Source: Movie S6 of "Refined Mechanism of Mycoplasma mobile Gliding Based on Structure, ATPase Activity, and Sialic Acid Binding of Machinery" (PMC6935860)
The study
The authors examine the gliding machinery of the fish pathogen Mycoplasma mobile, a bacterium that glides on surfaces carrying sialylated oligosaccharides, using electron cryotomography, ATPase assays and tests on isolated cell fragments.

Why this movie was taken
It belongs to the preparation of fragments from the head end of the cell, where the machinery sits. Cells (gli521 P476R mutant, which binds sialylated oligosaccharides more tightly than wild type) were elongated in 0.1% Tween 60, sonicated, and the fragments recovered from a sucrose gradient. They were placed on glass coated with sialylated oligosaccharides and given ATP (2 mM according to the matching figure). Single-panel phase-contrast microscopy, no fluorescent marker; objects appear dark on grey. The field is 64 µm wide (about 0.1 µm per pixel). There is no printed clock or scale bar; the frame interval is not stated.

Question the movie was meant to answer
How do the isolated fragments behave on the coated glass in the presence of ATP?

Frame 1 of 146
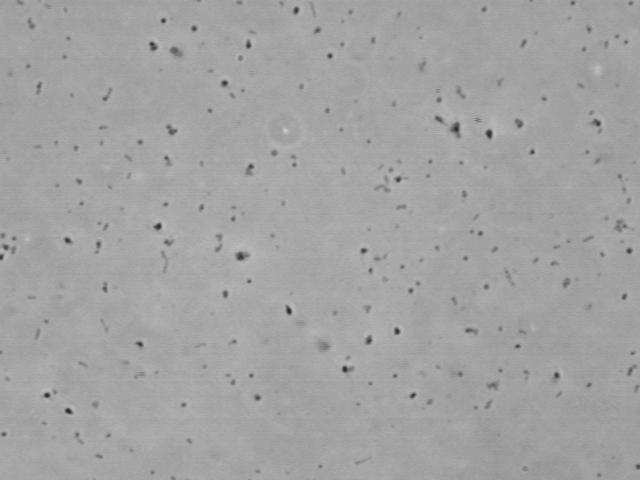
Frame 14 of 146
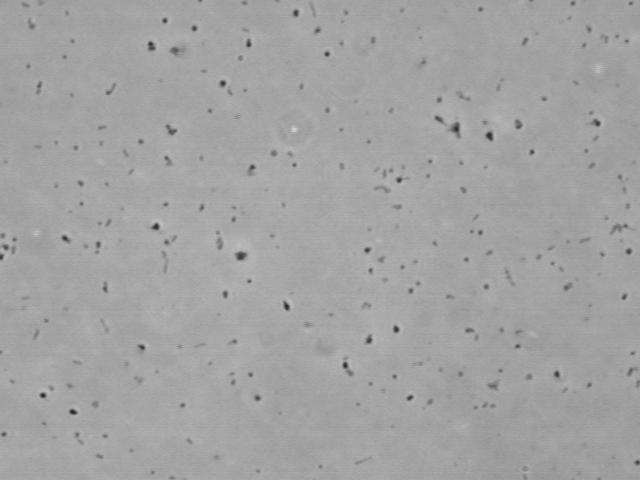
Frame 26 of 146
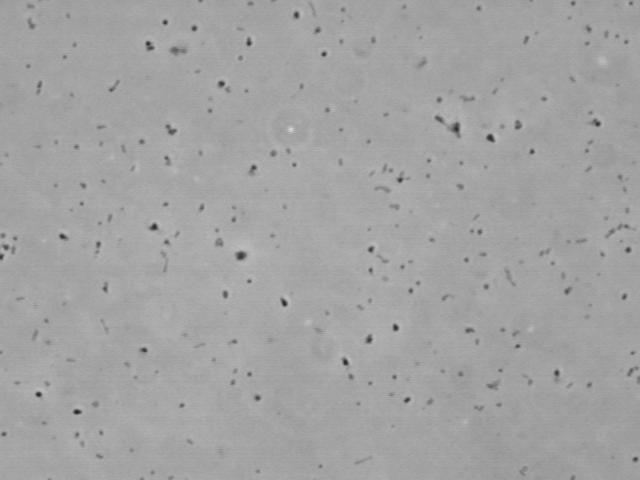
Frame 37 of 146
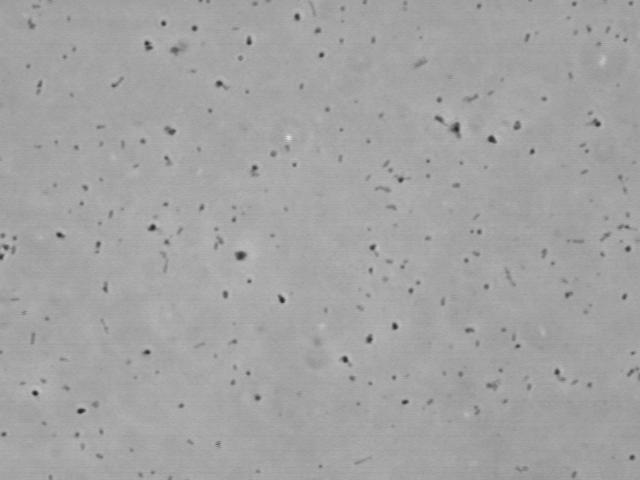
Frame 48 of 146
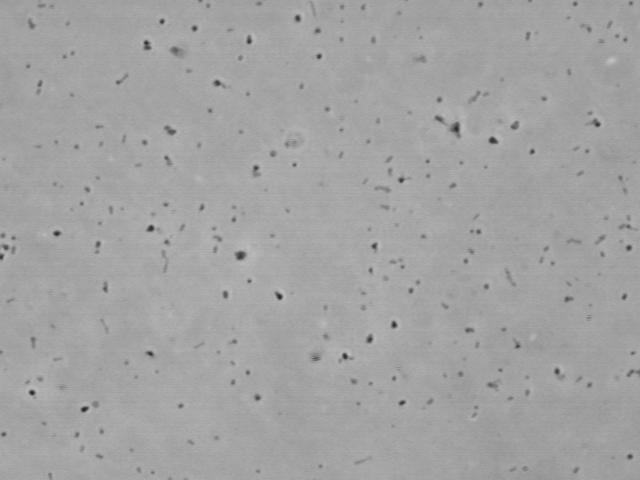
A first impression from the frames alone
Faint fragments glide faster than the darkest movers. Seen: pale movers advance about 0.45 µm per eleven frames or so against about 0.3 µm for dark ones as a group, throughout the movie. A simple loss of motor units might be expected to slow small pieces. Inference: open pieces may see all the added ATP while sealed, darker bodies run on their own depleted supply; or small pieces carry fewer tightly bound legs that resist motion, which would matter in the P476R mutant; or drag and cargo differ.

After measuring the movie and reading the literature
Pale cell fragments outrun dark bodies about twofold
In one film of isolated bacterial "heads" given ATP, pale fragments glide about twice as fast as the darkest moving bodies (73 against 22 objects at mid-film); why is untested, but sealed, starved dark bodies that cannot use the added ATP would explain it.

The cause cannot be tested in this movie: no permeability dye, no change of ATP or glucose, no second fragment movie. What can be tested is the speed difference, and it is there.

Mycoplasma mobile glides with a machine near its front end. The source authors broke elongated cells, collected fragments carrying that machine, and restarted them with ATP. I tracked every detectable object after excluding drift and splices. At mid-movie, 73 pale movers advance a median 0.44 µm per 11 frames and the 22 darkest 0.20 µm, a ratio of 2.2 (95% interval 1.5 to 2.9). Forty-five of 73 pale movers beat the fastest dark one; no dark mover reaches the pale median. The gap holds at five times and for isolated objects, but weakens, and is not significant at two of five times, if barely creeping objects count as movers. Noise and detection do not make it.

It is a difference between classes, not a smooth rule. Objects of intermediate-high darkness are slower than the darkest, the trend among pale movers is weak, and within the darkest it reverses. Length does not matter. By object-frames, 84% of the darkest move, more than the pale ones.

The dark bodies are nearly as dense as intact cells of the same mutant (0.69 against 0.79; pale 0.23), but they are smaller, with about 60% of the area and half the integrated darkness, and lack the leading neck seen in intact cells (13 of 22 front-heavy, against 87% of 167). So they should not be called whole cells. Intact cells travel about 3.1 µm/s, so a dense, larger body need not be slow.

I favour an energy explanation at about even odds. Heads respond to outside ATP; a sealed body should not take it up (established knowledge), and the wash buffer has no glucose. M. mobile without glucose is reported to glide at 0.31±0.30 µm/s and to restart on glucose; dark movers here would run at 0.36 or 0.54 µm/s, depending on an unstated frame rate. That is consistent with the reader's first suggestion but does not show it; no slowing was seen over the clip. Damage during preparation is the main rival. Drag, cargo and fewer resisting legs have little support.

The paper pools head speeds and does not report the difference. What is new is modest: two contrast classes with a twofold speed gap in one preparation, which would affect pooled speeds. Adding glucose, changing ATP, or a membrane-impermeant dye would decide the cause.

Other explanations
1. Damaged, rounded or partly disabled machinery in dark bodies after Tween 60 and sonication (about 30%). For: smaller and neckless. Against: 84% of the darkest still move (by object-frames), smoothly (CV 0.14, n=28 vs 0.17, n=43 pale). Needs labelling of the machinery per object; cannot be run.
2. Cargo, trailing pieces or contacts holding dark bodies back (about 10%). For: some carry a pale appendage. Against: effect survives removal of objects with neighbours; speed unrelated to material behind (rho 0.02) or to dark-body size (rho 0.08, p=0.73); larger S1 cells are faster.
3. Small pieces with fewer tightly bound legs meet less resistance in P476R (about 7%). For: the source model includes foot drag. Against: pale length does not predict speed (rho 0.10, p=0.33); intact P476R cells are fastest. No wild-type movie, so not tested.
4. Artefact from drift, noise, selection or broken tracks (about 3%). Against: checks. For: effect shrinks when creeping objects are included.

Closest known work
Nearest: PMC4937208 (opened): unfragmented M. mobile in glucose-free PBS glides at 0.31±0.30 µm/s, stops, restarts on glucose. Same: slow gliding without fuel. Differs: serum-coated glass, no fragments, no ATP, no contrast.
PMC6068192 (opened): Triton ghosts at saturating ATP glide at speeds similar to live cells. Same: opened bodies driven by outside ATP. Differs: detergent ghosts, no dark class beside them.
PMC6935860 (source, opened): same movie; pooled speeds only.
Left as new: the side-by-side twofold speed difference between contrast classes in one gliding-head field.
Seen in search results only: PMC8262943, PMC7052211, PMC8406192, PMC11864180, PMC8498583. The original gliding-ghost and elongated-cell papers did not come up, so were not checked.

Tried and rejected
Dark movers as whole cells: size and integrated darkness came out at about 60% and 50% of S1 cells, so that claim was dropped. Length and area as predictors of speed: none, in all, pale or dark movers. Slowing with time: none. Front/back appendage as brake: none. Whole-track net displacement dropped because curved paths lower it. A coloured projection gave no obvious match by eye to the Fig. 4A trace, so the frame interval stays inferred. S1 speeds come from nearest-neighbour tracking in a crowded field and serve as a reference only.

